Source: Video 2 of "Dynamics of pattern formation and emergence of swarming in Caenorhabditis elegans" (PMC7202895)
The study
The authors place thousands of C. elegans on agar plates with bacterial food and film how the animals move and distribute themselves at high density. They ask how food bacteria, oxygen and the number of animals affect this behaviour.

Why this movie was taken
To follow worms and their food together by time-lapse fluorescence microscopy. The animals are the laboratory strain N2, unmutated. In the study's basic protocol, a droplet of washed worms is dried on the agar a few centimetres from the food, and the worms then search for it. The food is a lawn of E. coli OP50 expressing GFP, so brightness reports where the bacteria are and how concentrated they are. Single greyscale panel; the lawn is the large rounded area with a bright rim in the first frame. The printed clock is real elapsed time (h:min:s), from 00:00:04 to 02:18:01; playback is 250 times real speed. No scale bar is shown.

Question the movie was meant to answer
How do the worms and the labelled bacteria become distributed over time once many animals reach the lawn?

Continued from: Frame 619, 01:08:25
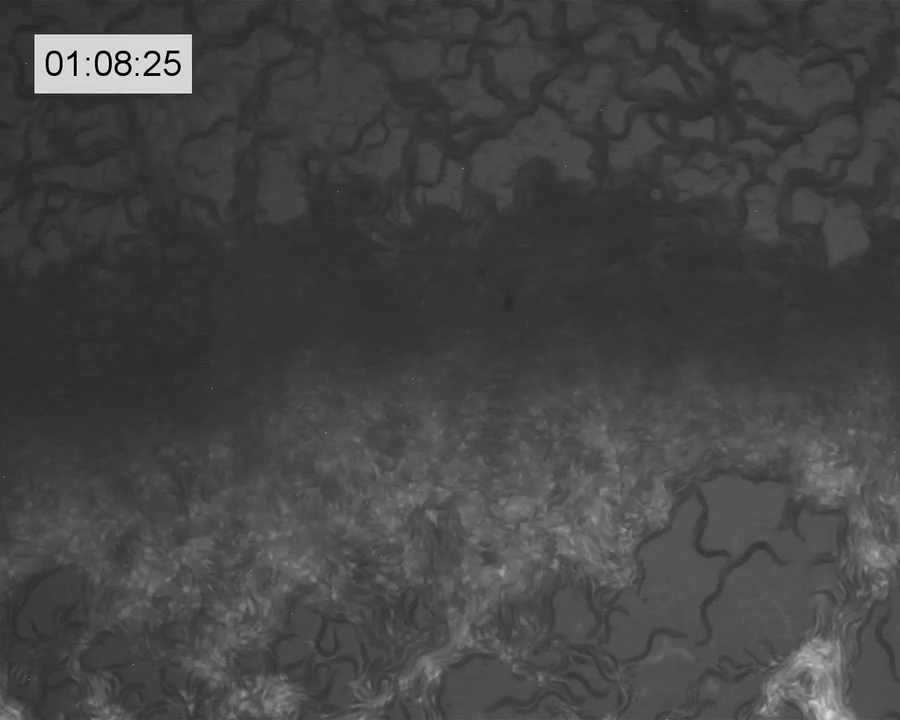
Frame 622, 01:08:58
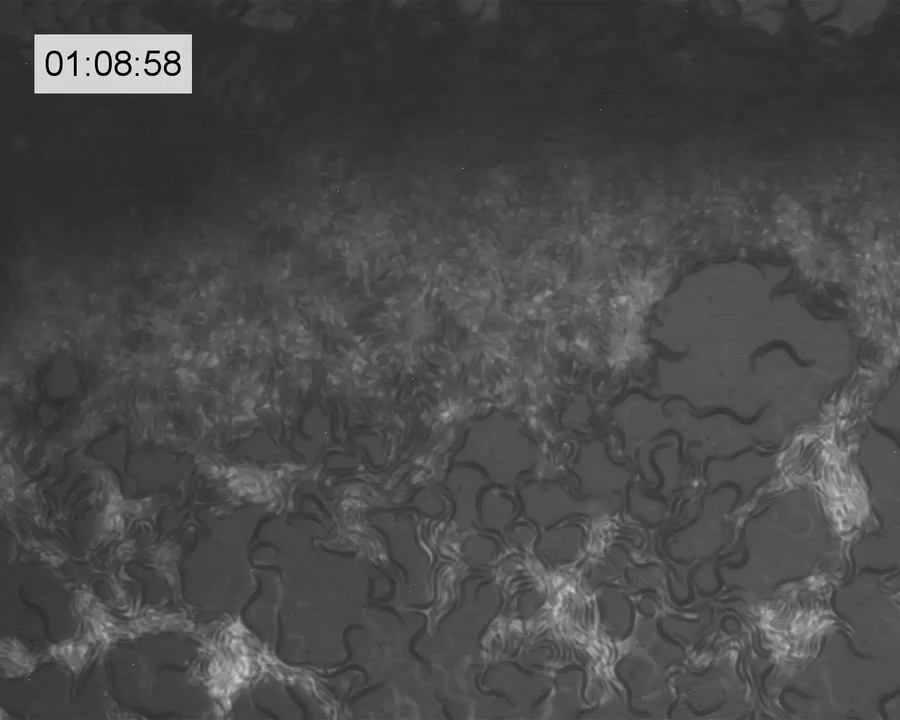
The swarm has barely advanced in these 33 seconds. Its rear, its front and the large bare area are displaced together, so the plate was repositioned again and the worms did not surge. Within the moved pattern, worms at the front keep closing small gaps: the leftmost loop has shrunk to a fraction of its earlier size. In contrast, the chain of worms crossing the large bare area has broken up, leaving a few separate animals and a smooth boundary lined with bodies. This supports the idea that bridges over wide, food-poor agar are short-lived, probably because little food or contact holds worms there.

The newly exposed ground shows that worms ahead have gathered most of the visible bacteria into GFP-rich junctions, where many bodies lie side by side. Thinner chains with much less GFP link these junctions, so contact can connect worms even where food is sparse. The junctions glow more strongly than the swarm's front, which fits food not yet shared or eaten by the main crowd.

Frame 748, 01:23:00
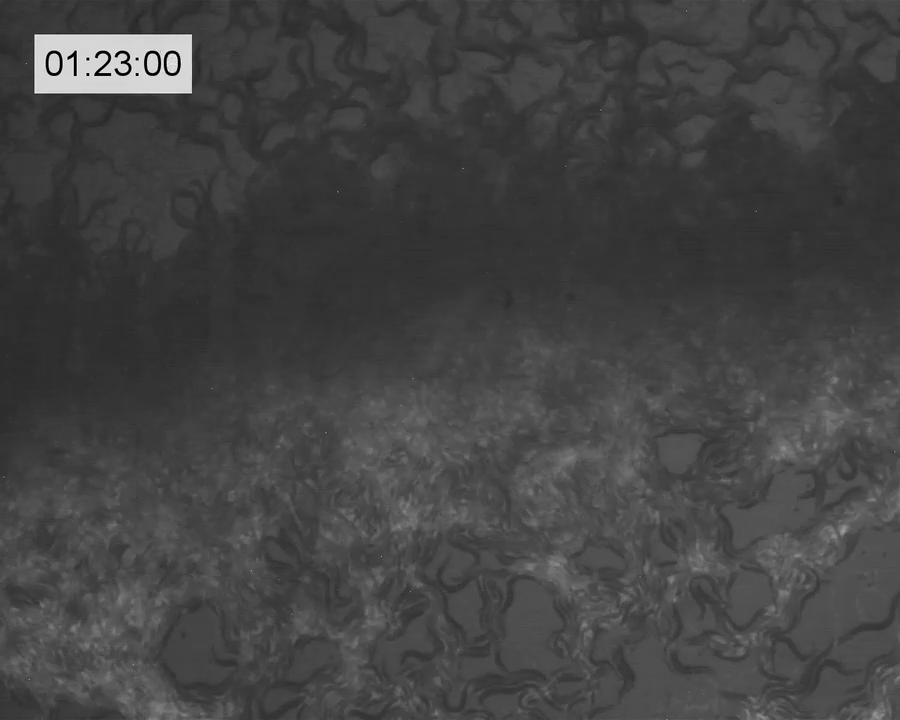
The swarm keeps translating as a unit, taking in the GFP-rich junctions ahead and shedding worms behind. Where its rear is in view, front and rear shift together, and the dark band keeps roughly its width. The plate was repositioned once, at 01:16:50; allowing for that, the boundary between dark and GFP-rich worms gains a little over two worm lengths in these 14 minutes, close to the earlier pace.

I need to revise my view of wide bare agar: it delays the swarm but does not stop it. By 01:11:13 worms had rebuilt bridges across the large gap, meeting in a star-shaped junction with little GFP, and by 01:15:44 bodies had filled most of it. Worm contact can therefore carry the front over food-poor ground, probably helped by capillary attraction.

The brightest junctions disappear into a broader, dimmer front, and the dark zone follows, supporting sharing then feeding. Behind, a wider net of touching worms lies on agar with little GFP, so depleted food apparently loosens the crowd faster than it disperses it.

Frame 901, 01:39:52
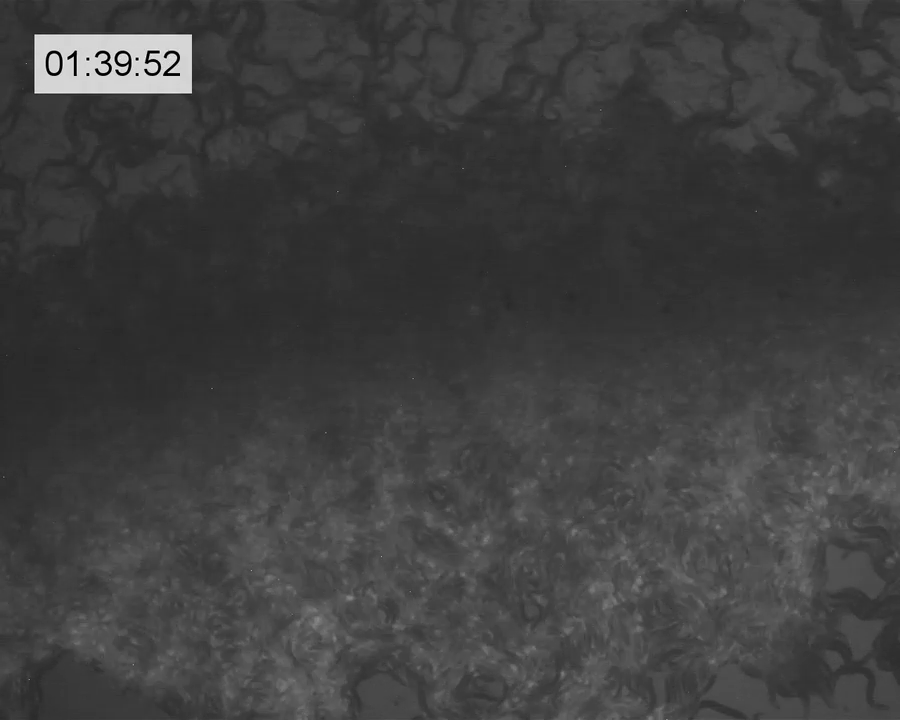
The swarm is fusing with the worm network ahead, turning a branched front into a broad, nearly continuous feeding mass. Worms repeatedly divide the bare agar with bridges of their bodies. A large open area at 01:28:37 is reduced to small loops by 01:34:15, and these are mostly filled by 01:37:02. Many bridging worms carry little GFP, which supports contact, probably through capillary films, as enough to close gaps without much food.

The GFP-rich zone becomes wider and more even while the brightest junctions fade, so bacteria are probably shared among more worms as well as eaten. The dark zone behind persists without thinning, so the swarm is still taking in loaded bundles as it clears them. The plate was repositioned four times, between 01:25:15 and 01:35:54; allowing for this, the boundary between dark and GFP-rich worms travels about three and a half worm lengths in 17 minutes. That is faster than before, about one worm length every five minutes instead of seven, as expected if thinner food is cleared sooner.

At the rear, touching worms still form a loose, GFP-poor net. Dark worms now also clump beside bare agar at the leading side, so low GFP alone does not mark the swarm's rear.

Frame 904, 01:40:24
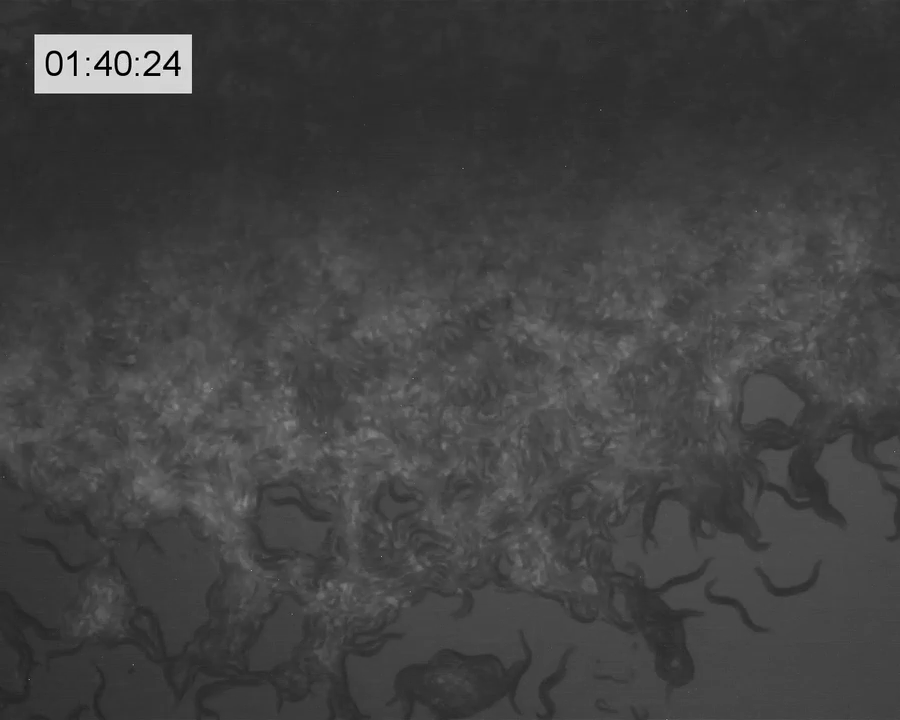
The swarm has barely advanced in these 32 seconds: its front, small bare loops and dark leading clumps are displaced together, so the plate was repositioned again.

The newly exposed ground shows that the swarm is running short of food ahead. Earlier repositionings revealed a network of GFP-rich junctions; now worms at the leading side border wide, smooth agar with almost no bacterial residue. A few GFP-loaded bundles remain on the left, still bridged to the swarm, and one compact cluster on bare agar keeps GFP inside a margin of dark bodies. Most visible bacteria are therefore held within the swarm or these bundles. The front is now roughly fourteen worm lengths beyond the rim where worms first entered, whereas a lawn as round as that near edge would be only ten or eleven across. This agar therefore probably lies past the lawn's far side, but that edge was never in view, so ground grazed clean is still possible.

On the right, dark worms hang from the front as short, GFP-poor fingers, and several animals are separate. Contact probably holds the fingers together, while little food retains the loners. Without new bundles, the swarm would have to live on the bacteria it already holds.

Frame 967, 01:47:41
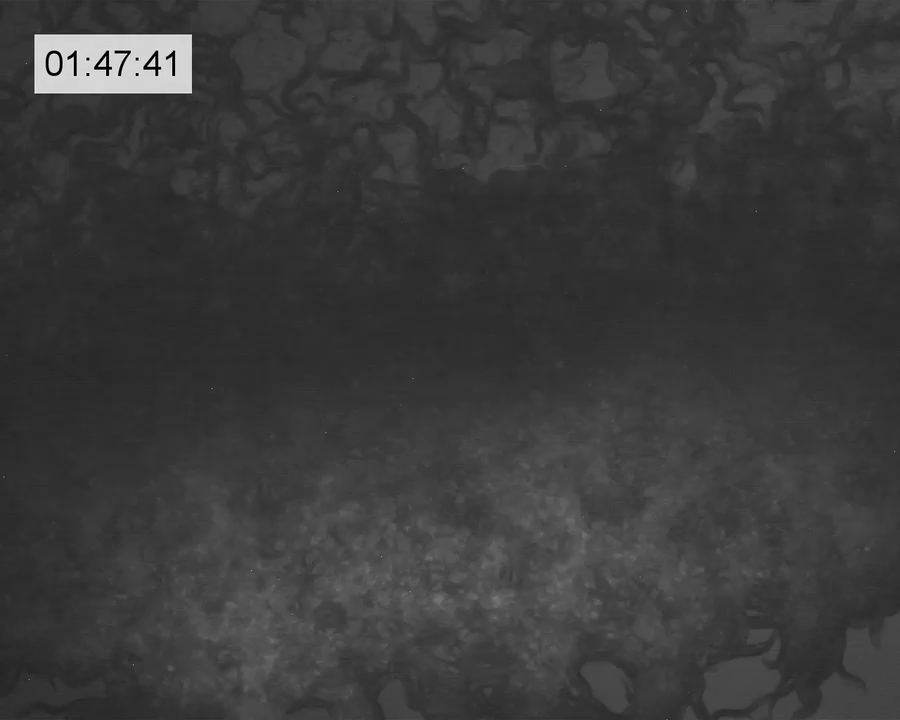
The swarm keeps moving even though little food lies ahead, because it carries bacteria with it while clearing them from behind. In about seven minutes the inner edge of its GFP-rich zone sweeps forward by two worm lengths or more, faster than before. The leading edge gains less, from under half a worm length on the left to about one and a half on the right, where it crosses agar that looked bare. Bacteria could not grow there that fast, so this is direct evidence of forward transport, probably by worms pushing and dragging bacteria in shared liquid. The open loops stay in place while shrinking, so this advance is not a repositioned plate.

Worms close the two main loops by about 01:42:40. The isolated cluster, still separate at 01:41:33, becomes bridged and is then engulfed with its bacteria. The dark right-hand fingers also merge into a fuller front.

Because its inner edge gains on its leading edge, the bright zone shrinks to less than half its area and grows dimmer, while the open agar dims little, fitting feeding and further dilution. The rear withdraws too, exposing a GFP-poor net of touching worms. Earlier I tied advance closely to loaded bundles ahead; carried food, contact and departure from the depleted rear are probably enough for now.

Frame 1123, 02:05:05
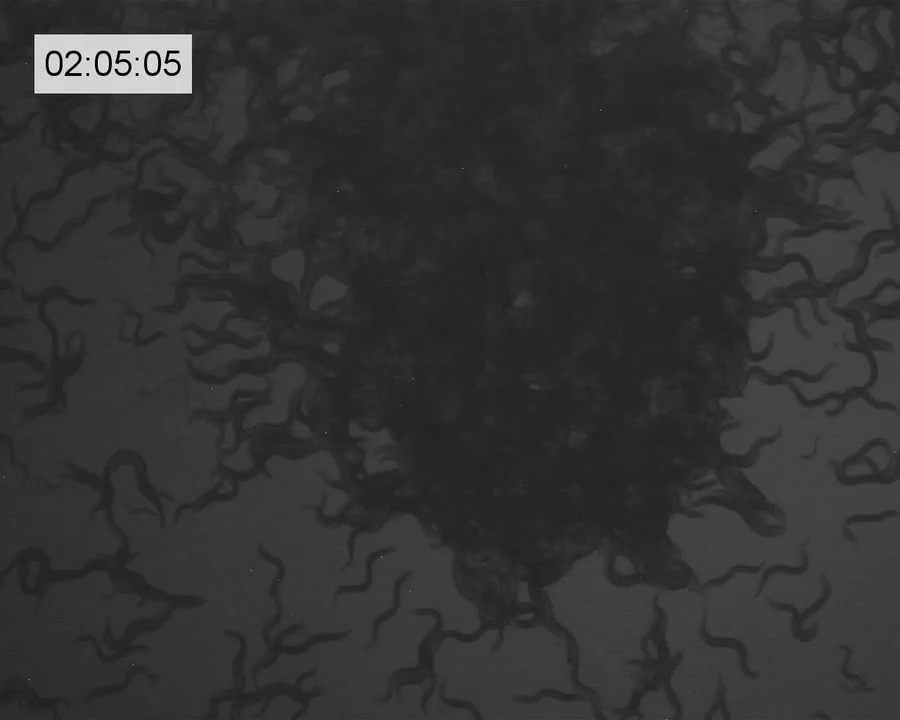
The swarm has eaten through the food it carried and is now coming apart. Its GFP-rich zone dims and shrinks from the flanks inward: a central patch by 01:53:18, barely detectable by 01:59:28 and gone by 02:01:45. The exposed agar does not darken similarly, and no GFP-rich region appears outside the shrinking crowd. Consumption therefore now explains the loss better than dilution or transport; the worms' pharyngeal grinders probably broke up the bacteria before the gut digested the GFP.

Dispersal follows the same order. The flanks, dark first, recede and fray into strands while the centre still holds a little GFP. By 02:05:05 gaps are opening within the dark core, and separate worms and small clusters occupy the surrounding agar. Without bacteria, worms probably resume roaming, and with less bacterial respiration oxygen probably recovers. The core outlasts its visible food by minutes, so contact, capillary adhesion or the worms' own respiration may delay its breakup.

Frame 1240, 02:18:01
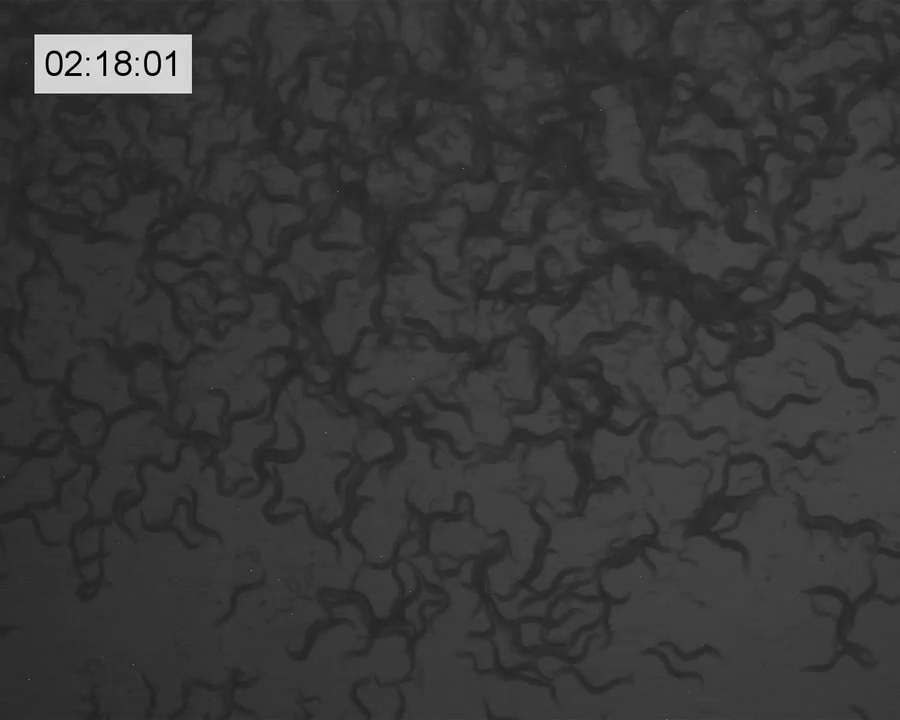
With its food gone, the swarm dissolves from a compact mass into a loose, shifting network of worms. The breakup is fast: by 02:07:20 holes riddle the core, and by 02:09:34 only strands and small clumps remain. Worms then spread over agar that was nearly empty, probably because loss of food releases them into roaming and less bacterial respiration lets oxygen recover. No GFP-rich patch appears as the bodies separate, so the dark core was not hiding a large store of bacteria, which strengthens the case for consumption.

Afterwards worms keep meeting and parting: a thick bundle present at 02:13:32 has gone by 02:16:18, and others form elsewhere. Capillary contact probably sustains these chains, but they no longer coarsen into a mass, so I gave adhesion too much weight earlier; compact swarming probably also needs bacteria, low oxygen or greater crowding. The state resembles the GFP-poor net formerly left behind the swarm, now extended across the visible population.

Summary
N2 worms gathered the *E. coli* lawn into their own crowd, travelled with it, ate it and dispersed. The lawn stayed intact until the first worm crossed its rim at about 00:10:37. By 00:18:30, worms had clustered at its edge and drawn bacteria between their bodies, beyond the original rim brightness. Clusters joined through worm bridges, some of which broke and reformed, and by 00:45:58 formed a swarm moving into the lawn. Scattered worms ahead had already packed bacteria into GFP-rich bundles, which the swarm absorbed. Its front stayed loaded with food, a dark, depleted zone followed, and worms loosened into a net behind. From 01:40:24 it advanced onto nearly bare agar, carrying bacteria. Visible GFP was gone by 02:01:45, the core broke up from about 02:05, and by 02:18:01 only a loose network remained. Food probably retained worms at the front and its loss released them at the rear, with low oxygen and capillary contact helping; neither was measured here, though in another movie of this study oxygen fell below 2% once a swarm covered the probe and rose again as it left.

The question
Worms and bacteria become concentrated together, then separate into a moving gradient: food-rich front, depleted crowd, sparse rear. The movie answers this clearly for spatial distribution. The even lawn at 00:00:04 becomes GFP-filled worm bundles at 00:24:39; the gradient is plain at 00:58:19 and persists, broader and dimmer, at 01:39:52; at 02:18:01 worms are dispersed without visible food. Allowing for plate repositioning, the boundary between depleted and food-rich worms travelled about eleven worm lengths from 00:45:58 to 01:47:41. Cause is answered only partly. Feeding best explains the final GFP loss, and bleaching does not, because the untouched lawn held its brightness; but dilution, transport and stacked bodies affect brightness earlier. One population without controls cannot establish the roles of oxygen or worm number.

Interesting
First, worms carry bacteria onto nearly bare agar (01:40:24 to 01:47:41), up to about one and a half worm lengths, so a swarm might spread its prey. I am confident of transport, not of its mechanism. Fluorescent beads mixed into the lawn, and culturing bacteria from the swarm's path, would test passive carriage and survival.

Second, worms clump and bridge with little GFP (00:18:30 to 00:24:39, and again around 01:11:13), yet after the food is gone their network no longer coarsens. Adhesion may build contacts while food or crowding stabilises them. The observation is firm; the explanation is tentative. Varying surface wetness, worm density and oxygen separately would test it.

Third, the swarm's rear retreats as its front gains ground, for example from 00:54:23 to 00:58:19, and the depleted boundary speeds up as the food thins, from about one worm length every seven minutes around 01:00 to one every three and a half to four after 01:40. Both suggest that depletion rate sets its speed. I am moderately sure. Slow-pumping *eat-2* mutants and lawns of different density should change speed predictably, with crawling speed measured as a control.

